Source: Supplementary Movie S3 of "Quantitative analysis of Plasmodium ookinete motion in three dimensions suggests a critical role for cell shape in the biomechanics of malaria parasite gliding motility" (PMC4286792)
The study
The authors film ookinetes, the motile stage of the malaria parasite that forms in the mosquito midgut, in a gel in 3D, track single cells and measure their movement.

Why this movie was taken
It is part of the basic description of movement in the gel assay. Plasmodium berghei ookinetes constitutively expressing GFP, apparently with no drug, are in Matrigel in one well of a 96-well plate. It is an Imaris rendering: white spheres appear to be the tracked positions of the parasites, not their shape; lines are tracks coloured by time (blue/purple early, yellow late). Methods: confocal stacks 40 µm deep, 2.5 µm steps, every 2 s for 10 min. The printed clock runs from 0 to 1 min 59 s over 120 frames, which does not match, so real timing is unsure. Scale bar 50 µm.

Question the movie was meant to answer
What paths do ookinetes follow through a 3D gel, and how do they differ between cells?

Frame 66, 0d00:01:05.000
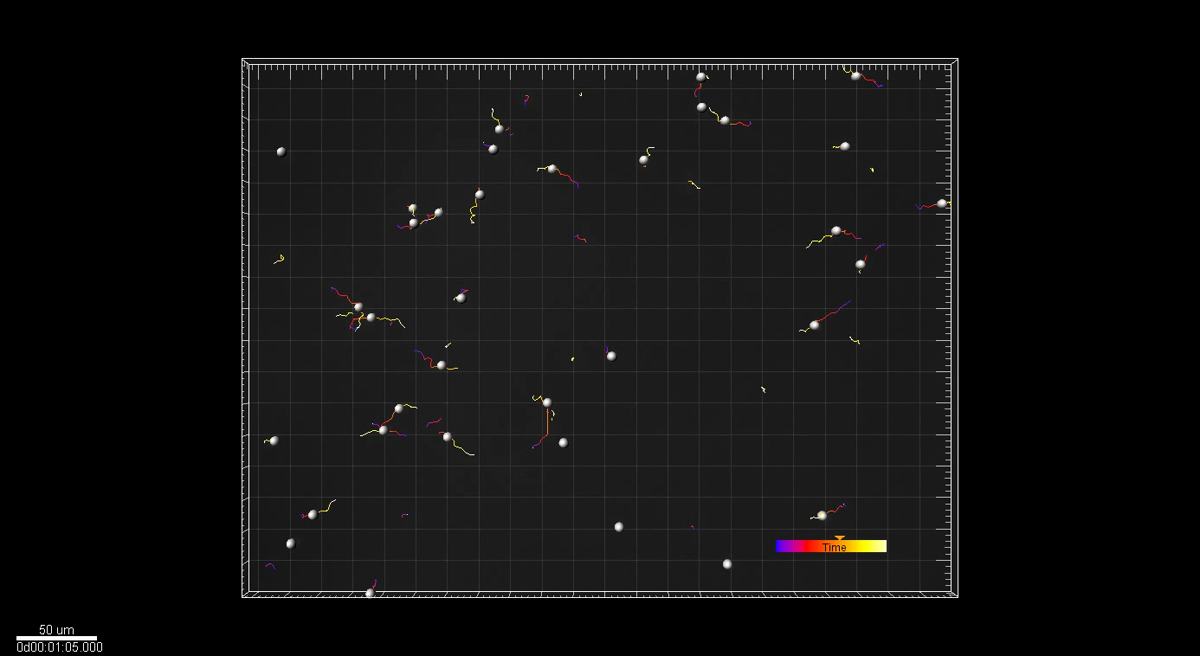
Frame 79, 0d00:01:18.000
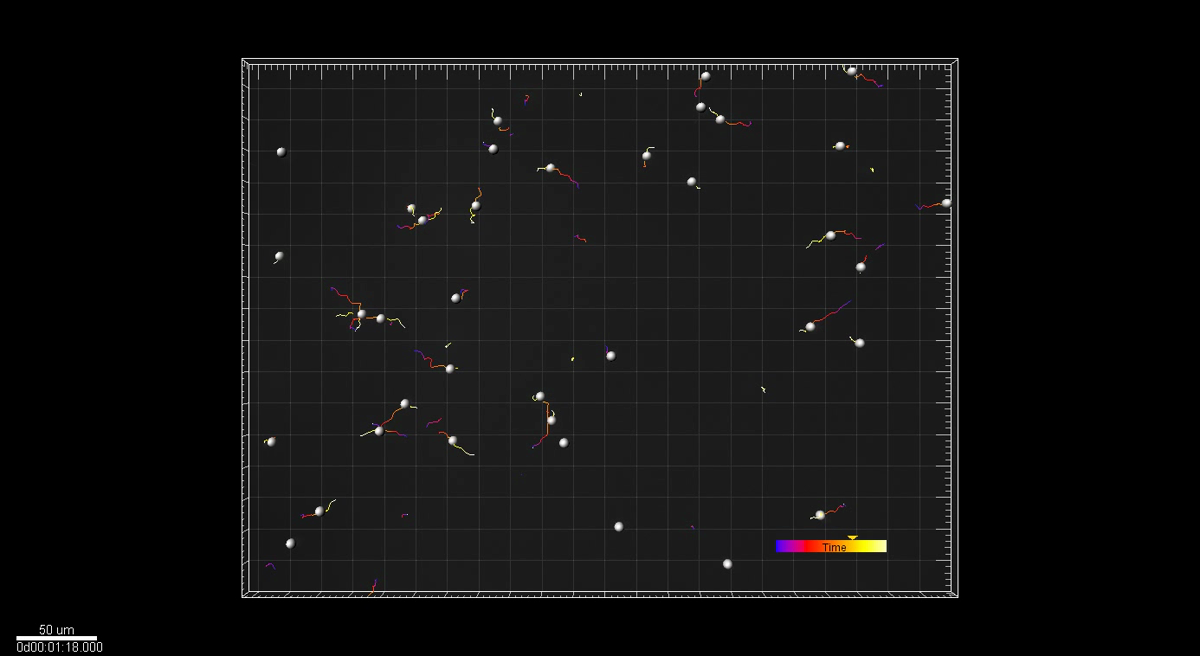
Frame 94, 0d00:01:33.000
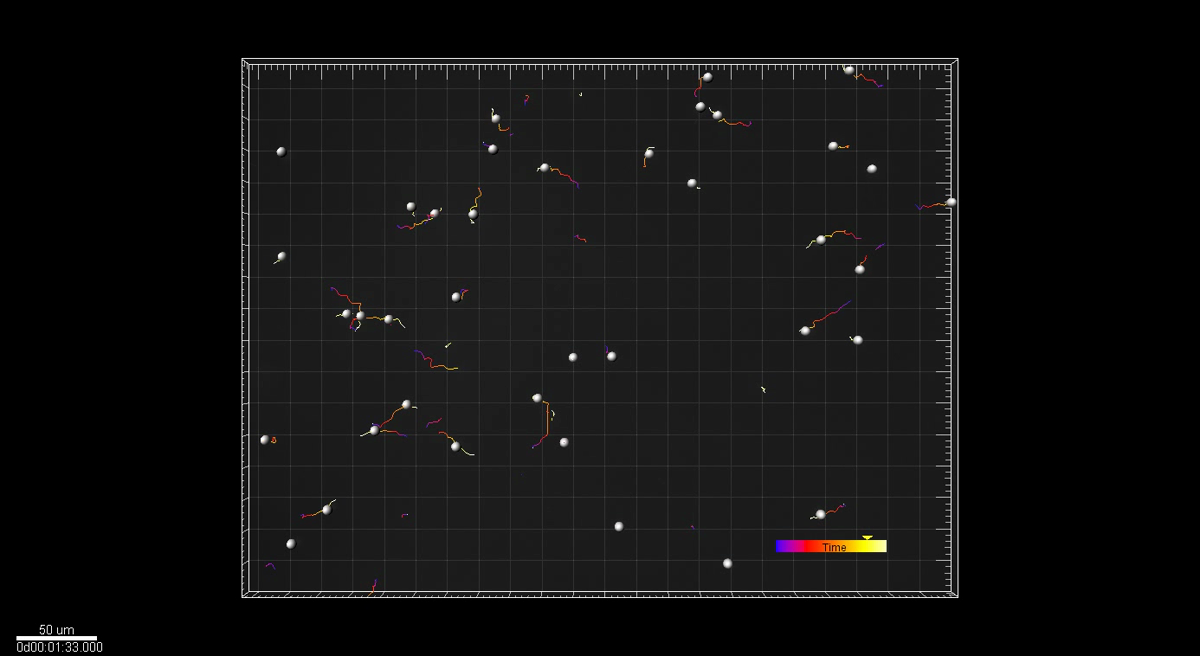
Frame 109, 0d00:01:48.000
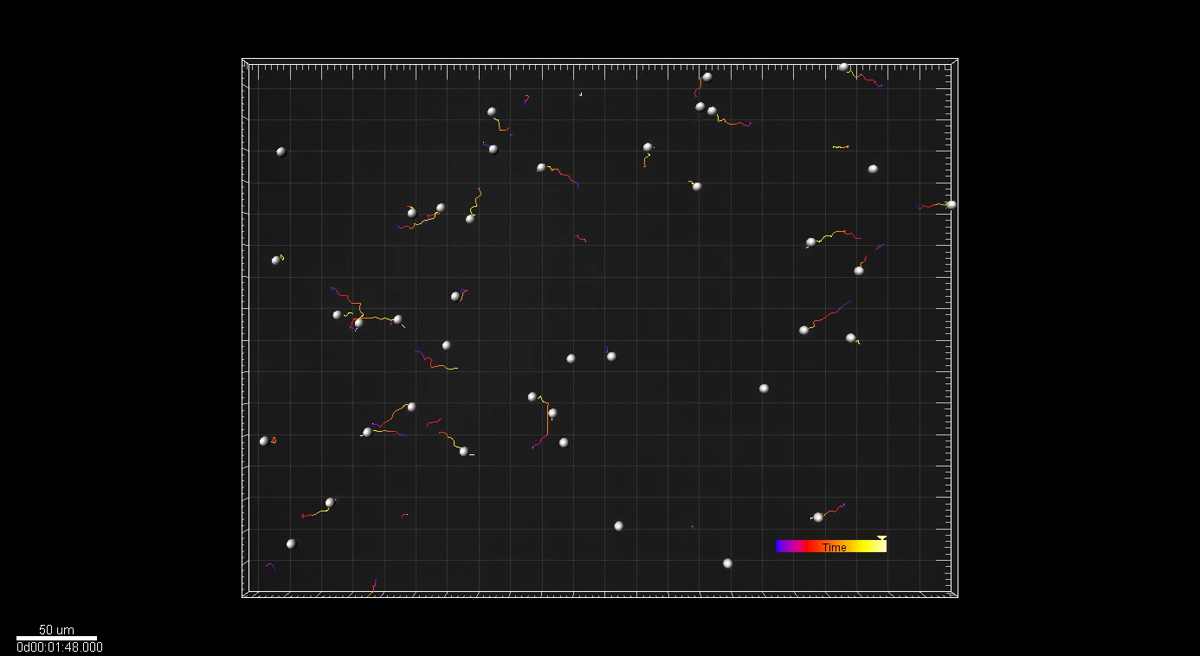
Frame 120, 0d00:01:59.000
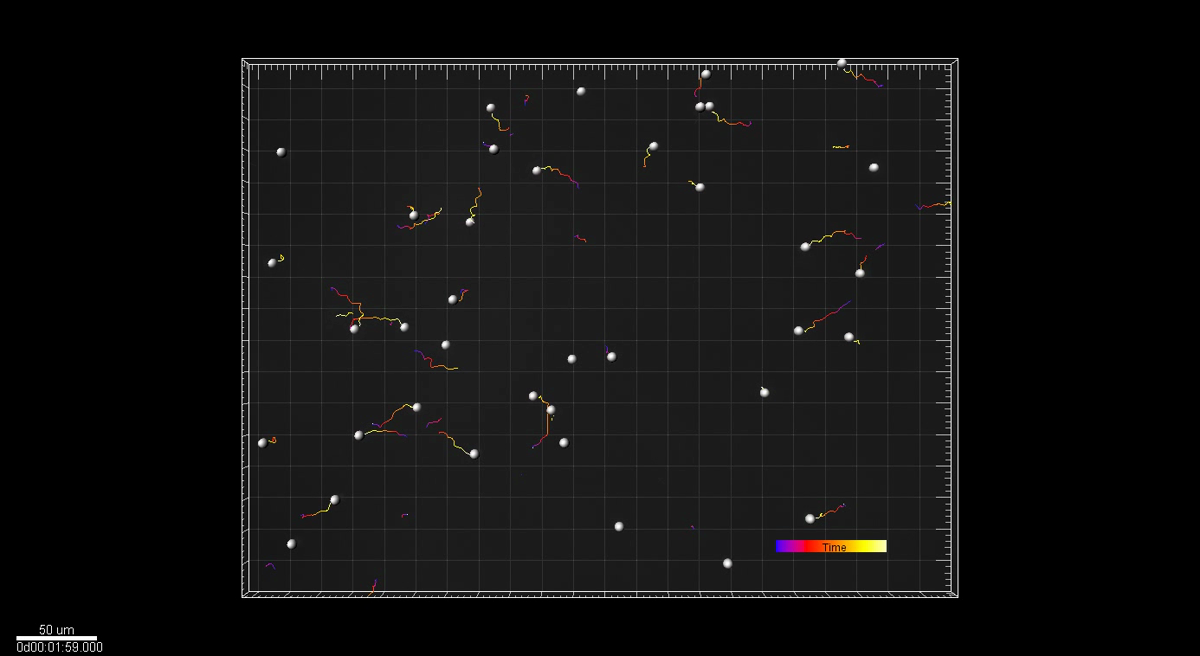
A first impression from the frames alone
The restarted ookinete advances in a regular zigzag, with repeated sideways swings and stepwise progress. After starting, its sideways position alternates with extremes about every 16–18 frames (roughly frames 73, 89 and 107 on one side, and 79, 97 and 116 on the other). Forward progress comes in steps of about 5 µm separated by near-plateaus around frames 82–86, 94–103 and 113–120. The swing is about 2–3 µm wide, above the jitter of fixed cells. A helix seen obliquely would couple swing and step in this way, so this may be the best single candidate for corkscrew motion here. The summary says most other cells lack a clear rhythm. Its period is about half the leader's reported ~37 frames, which would mean rotation rate differs between cells or that one of the two is not a full turn. Helical gliding is known from other work; the period and its spread are read by eye here.

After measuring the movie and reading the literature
Restarted malaria parasite corkscrews forward in even turns
One malaria ookinete that sat still for half the movie then moved off with a regular side-to-side, stop-and-go path, which is probably the already published corkscrew motion viewed slightly end-on.

Ookinetes travel through gel like slow corkscrews, and the source paper was written to measure that. The question was whether one cell, still for half the movie, shows it clearly once it starts. The decisive test, depth against sideways swing, cannot be run because no z coordinates are published.

The observation holds for this cell. It stays within a micrometre until frame 59, leaves at frame 60 and covers 22 µm. Its sideways extremes fall at frames 65, 72, 80, 89, 97, 107 and 115: a swing about 2.6 µm wide every 17 frames. Progress nearly halts in frames 94-103 and is much faster on either side; no clear plateau exists early in the run. Tracking did not invent this. Movie S2 is the same recording, mirrored, and the raw fluorescent body swings with the track (r = 0.94) and turns at the same period.

The coupling between swing and advance favours a corkscrew over a flat zigzag. A steady flat snake surges twice per cycle; a helix tilted out of the image surges once, a quarter cycle out of step. The cell surges once, offset by 258 degrees, matching a simulated helix tilted about 25 degrees. Wandering walks give an equally strong fit with this coupling in 0.2-1.0% of runs. Radius (1.3 µm) and pitch (6.8 µm) are inferred.

Several results urge restraint. A wide-band spectral test is not significant (p = 0.40), a good sinusoid fit alone arises in 7-12% of walks, and the cell was picked from 24 movers. Only 5 of 24 movers, this one included, show the coupling; a helix lying flat would not, so the other 19 are undecided. The claim covers one cell. Handedness, body roll, the restart's cause and the motor mechanism are untested.

One part of the interpretation fails: the leader's 37-frame period has no footing, its extremes being few and irregular (CV 0.39). That turn time differs between cells is known from the paper, whose Figs S1 and S4 span about 0.85 to 2.45 min.

The paper already reports this motion. It cites these very movies for helical paths and tabulates period, radius and pitch (Figs 2, 3). Seventeen frames is 34 s at the stated interval or 85 s if 120 frames span ten minutes; only the second lies within the published 96 +/- 24 s, and timing is unresolved. Helical gliding in Matrigel was known earlier, and periodic speed bursts are described in Toxoplasma. The cell is a good illustration, not a discovery.

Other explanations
Flat zigzag at near-constant speed: predicts two surges per cycle; one seen, 8.5-frame axial amplitude 0.02 µm. About 7%. A flat zigzag with stick-slip once per cycle could mimic the projection; only z excludes it.
Chance rhythm in a wandering walk, chosen from 24 movers: fit plus coupling 0.2-1.0% per cell, so selection over 24 cells weakens it to roughly 5-20%; wide-band p=0.40 favours caution. Body rotation and recurrence at 34 frames argue against. About 10%.
Tracking or rendering artefact: raw Movie S2 gives the same swings, r=0.94. Under 3%.
Twofold difference from the leader, or half turns: untestable, as the leader has no regular extremes. Half turns are disfavoured because a projected circular helix swings once per turn.

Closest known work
Nearest: PMC4286792 (source, opened): same recording, helical motion with period, radius, pitch and spread. Left over: only the description of this one cell.
PMC3402405 (passages opened): 84% of motile wild-type P. berghei ookinetes in Matrigel glide helically, IMC1h knockouts go straight; no period found in the passages read.
PMC3906025 (passages opened): Toxoplasma in Matrigel, irregular left-handed corkscrews with periodic speed bursts and pauses tied to curvature and torsion; nearest to the stepwise progress, but another parasite and real 3D speed, whereas here the steps may be projection.
PMC7471008 (passages opened): ookinetes spinning on the midgut; cites stationary rotation, spiralling and straight modes.
PMC8033522 (passages opened): sporozoites helical inside hydrogels; ookinetes between gels.

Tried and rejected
Common period across cells: depends on detrending (17.5-36 frames with a 41-frame window; 17-45 with polynomials), and only 2 of 24 movers beat the wide-band null, this cell not among them. In a check many best periods sit at the 30.5-frame search limit, so they are not read as periods. 2:1 ratio with the leader: rejected. Depth from sphere size: about 6,000 to 6,800 then 6,500 units, 17-frame R2 0.26, uncalibrated, inconclusive. First script failed on a missing module.

